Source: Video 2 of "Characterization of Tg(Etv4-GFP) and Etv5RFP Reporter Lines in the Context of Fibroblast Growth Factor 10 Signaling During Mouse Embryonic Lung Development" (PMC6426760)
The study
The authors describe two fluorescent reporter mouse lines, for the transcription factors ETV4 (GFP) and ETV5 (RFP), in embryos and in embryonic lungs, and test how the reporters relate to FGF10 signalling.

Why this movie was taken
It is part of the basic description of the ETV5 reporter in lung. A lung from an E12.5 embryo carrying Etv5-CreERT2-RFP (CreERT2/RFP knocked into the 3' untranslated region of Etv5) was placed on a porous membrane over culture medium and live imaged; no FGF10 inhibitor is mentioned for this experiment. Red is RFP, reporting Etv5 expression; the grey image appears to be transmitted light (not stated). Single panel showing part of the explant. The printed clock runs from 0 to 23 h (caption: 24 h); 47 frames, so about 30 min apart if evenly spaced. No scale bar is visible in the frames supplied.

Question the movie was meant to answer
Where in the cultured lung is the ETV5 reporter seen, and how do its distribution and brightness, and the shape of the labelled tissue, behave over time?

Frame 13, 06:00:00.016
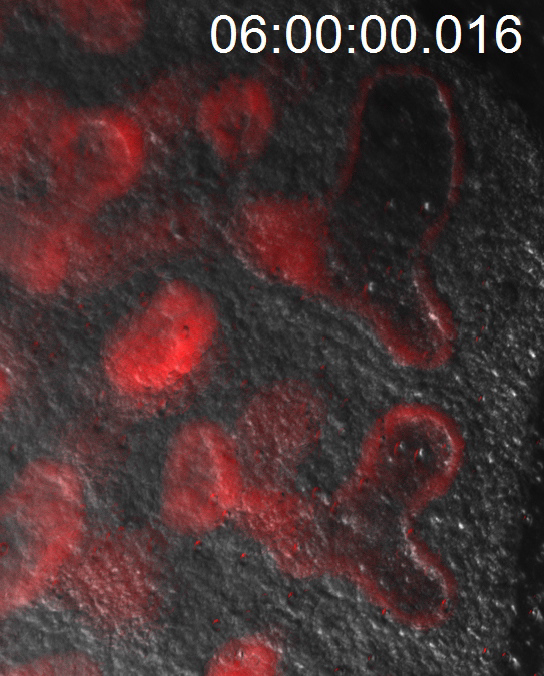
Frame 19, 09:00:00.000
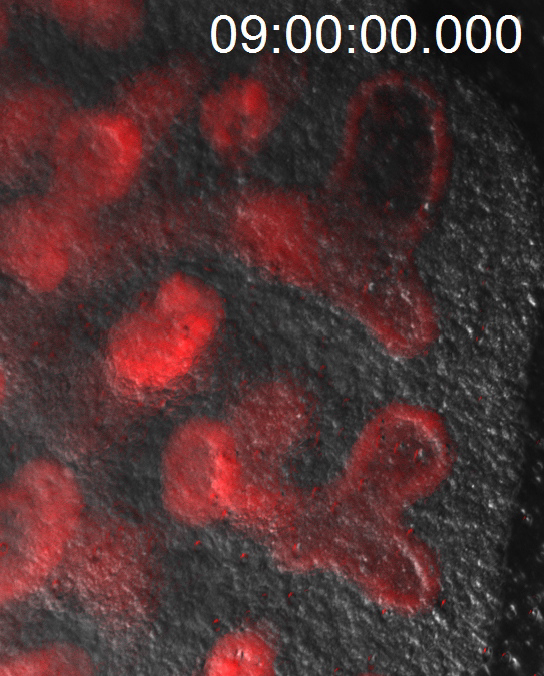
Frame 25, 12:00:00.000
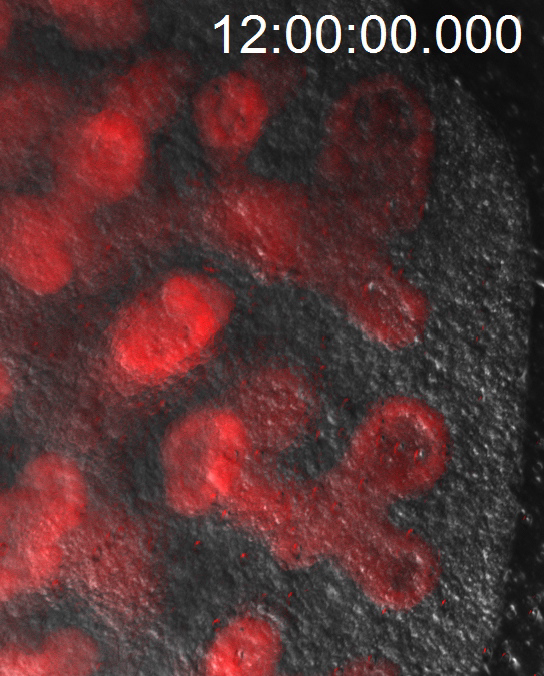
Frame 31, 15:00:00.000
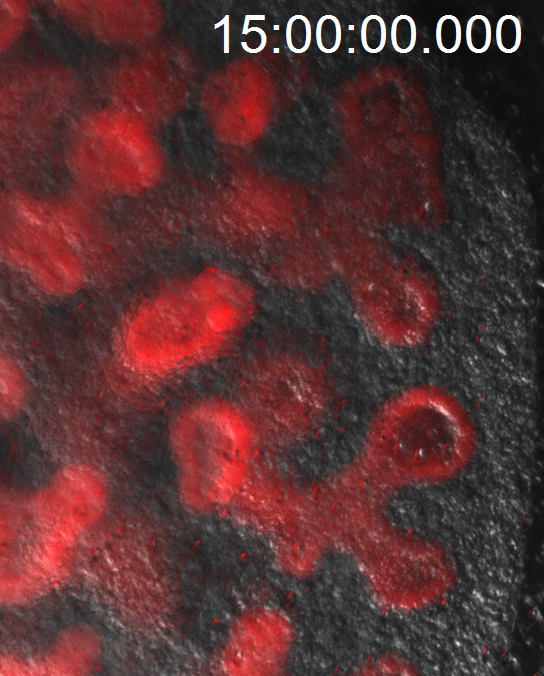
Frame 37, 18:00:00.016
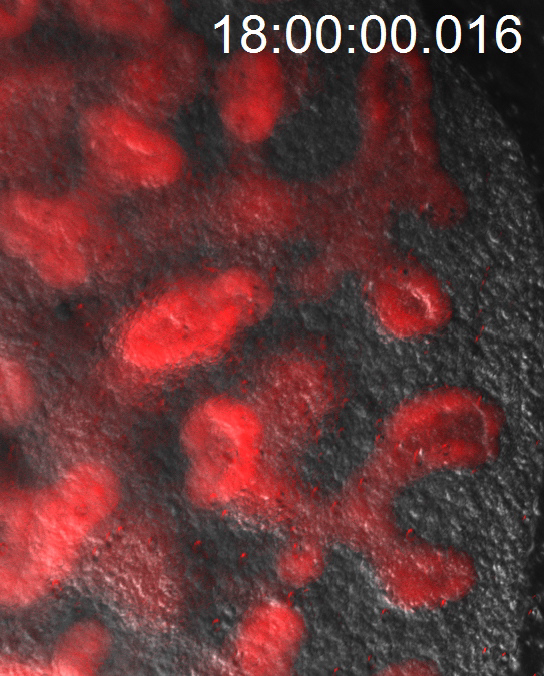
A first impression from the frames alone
Each peripheral lobe closes, reopens and closes its lumen on its own schedule before it elongates. The frames show that closure is not a single event. The lower bud's lower lobe is veiled at about 10.5 h, shows a dark lumen again at about 11.5-13.5 h, then closes. Its sister's lumen shrinks near 11 h, is widest at about 15-15.5 h, and narrows by 17-18 h. The neighbouring bud's lower lobe reopens at about 14-16 h, then becomes a slit. The two lobes of the lower bud lengthen most clearly after their swollen phase. The order also argues against a simple planar tilt: the lobe lying between the two early-veiled lobes stays open longest. Inference: each lobe may swell, then slim and extend, with local wall stiffness or local fluid handling setting the time. The cycle takes hours, far slower than known airway peristalsis. Uneven bending of the explant in depth remains a serious alternative.

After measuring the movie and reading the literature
Lung bud tips narrow, then reopen at staggered times
In one cultured mouse lung, the dark hollows of three airway bud tips faded as the tissue margin pulled back; one clearly and two slightly opened again at different times, but they did not wait to slim before lengthening, and true volume was never measured.

The first reader saw the dark hollow of each peripheral airway lobe fade, return and fade again, and proposed that each lobe swells, slims and extends on its own schedule. What this needs most, lumen volume in three dimensions and a perturbation, cannot be had from one widefield plane, so cause is untested.

Seen: the hollow fades in 3 of 3 lobes (contrast 0.75-0.88 to 0.39-0.54). Outer width clearly narrows in only 1 of 3 (71 to 59 px in the neighbouring bud's lobe); the other two change by 2-4 px between fixed windows. Reopening is strong in that same lobe (+0.25 contrast, +16 px) and small in the others. In fixed windows the lower lobe's contrast does not recover; its peak is brief. A fourth region, the big bud's upper part, narrows and does not reopen.

Different timing is supported. The lower lobe's contrast peaks 4 frames (3-9) before its sister's and 5 (5-6) before the neighbour's, and it slims while its sister is still swollen. The other two are not separable by contrast peak.

Independence is only partly supported. The explant margin withdraws and returns at 10 of 10 rows over frames 11-32. Width changes follow the margin in 2 of 3 lobes (0.89, 0.74), which follow each other (0.80). The lower lobe does not (0.24). Two interior buds do not withdraw, so this is a margin event.

The order 'before it elongates' is not supported. In 2 of 2 measurable lobes, extension beyond the cleft begins before or during re-swelling, and the upper lobe is fastest at frames 25-31. The third lobe hardly lengthens in view.

Outside debris remains sharp and in place, so gross stage drift is unlikely. Bending or thickening near the margin is not excluded and may cause much of the fading, since fading is general while clear narrowing is not. Pressure change, spreading tension and rotation remain possible.

The other movie shows no such cycle, 0 of 1, with a different reporter. The source paper measures reporter brightness only; Figures 3-6 and Supplementary Figure 1 do not plot lumen size, though Figure 4 stills show lobes going from filled to hollow. The nearest paper, PMC8126414, already reports dynamically collapsed tubes in elongating cultured lung. Left as new is a modest description in one lung: staggered, mostly weak reopening, coupled to the margin in two lobes of three.

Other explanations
A. Optical veil from bending or thickening near the margin. For: widefield; margin withdraws; lower-lobe wall edges blur as the veil appears (0.16 to 0.08); fading is large in 3 of 3 lobes but clear narrowing occurs in 1 of 3. Against: width rebounds by 16 px in one lobe; outside debris stays sharp, which excludes gross stage drift but not tissue bending. Main cause of fading: 0.45 (overlaps with the main reading).
B. Local swelling and slimming timed by each lobe. For: staggered peaks; lower lobe uncoupled from the edge and from both other lobes (width 0.34, 0.19). Against: two lobes move together; extension does not wait for slimming (0 of 2). Some lobe-specific timing: 0.7 as description; an autonomous cycle as mechanism: 0.2.
C. Rising reporter in roof cells. For: 5-fold brightening. Against: cannot give width or contrast rebound. Contributes to fading; alone 0.05.
D. Airway peristalsis. Undersampled at 30 min; unlikely to give smooth multi-hour trends: 0.03.
E. Rotation out of plane. The neighbour's lobe becomes round and hardly lengthens in plane: likely contributes to its final closure, 0.5 for that lobe.

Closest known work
Nearest: PMC8126414 (opened, passages): light-sheet time-lapse of cultured mouse lung shows 'dynamic collapsed morphologies in elongating epithelial tubes', wider lumina at tips and branch points, cause of collapse left open. Same: narrow lumina in lengthening tubes over hours. Differs: the passages read do not describe lobes reopening, or margin withdrawal. It found that removing the trachea changed neither branching nor tip shape, which weighs against a simple pressure cause. Left as new: staggered partial reopening in 3 lobes of one lung, and its coupling to the margin in 2 of 3.
PMC9901166 (opened, passages): lumen chloride affects growth; mentions periodic distension and relaxation of end buds by peristalsis.
PMC4493131 (opened, passages): peristaltic fluid flow, faster and reversible.
PMC8673560 (opened, passages): negative transpulmonary pressure slows branching; not lobe time courses.
PMC7835514 (opened, passages): review of pressure, peristalsis and branching.
PMC9536751 (abstract only): collapse and FGF10 alter buckling.

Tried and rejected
My first draft claimed a shared event in all lobes and motion of the whole explant. Further tests went against both: the lower lobe is uncoupled, 0 of 2 interior buds withdraw, and the big bud does not reopen, so the claim is narrowed to 2 of 3 lobes and the margin. Level correlations (0.94, 0.87, 0.25) come from smooth series and are replaced by change correlations; the shift null is coarse. Mesenchyme patch tracking had low correlations (0.2-0.6) and is not relied on. Phase correlation of debris gave two false jumps. Local texture sharpness was roughly flat in mesenchyme but rose in the lobe patches as the veil appeared, so it cannot exclude local defocus. Boundary errors in the tip table (cleft before frame 14; neighbour's lower tip from frame 31) were not used. Interior-bud areas depend on the threshold; only their positions were used. Big-bud rims after frame 29 are unreliable (L-R jumps). A check failed in part and was redone.

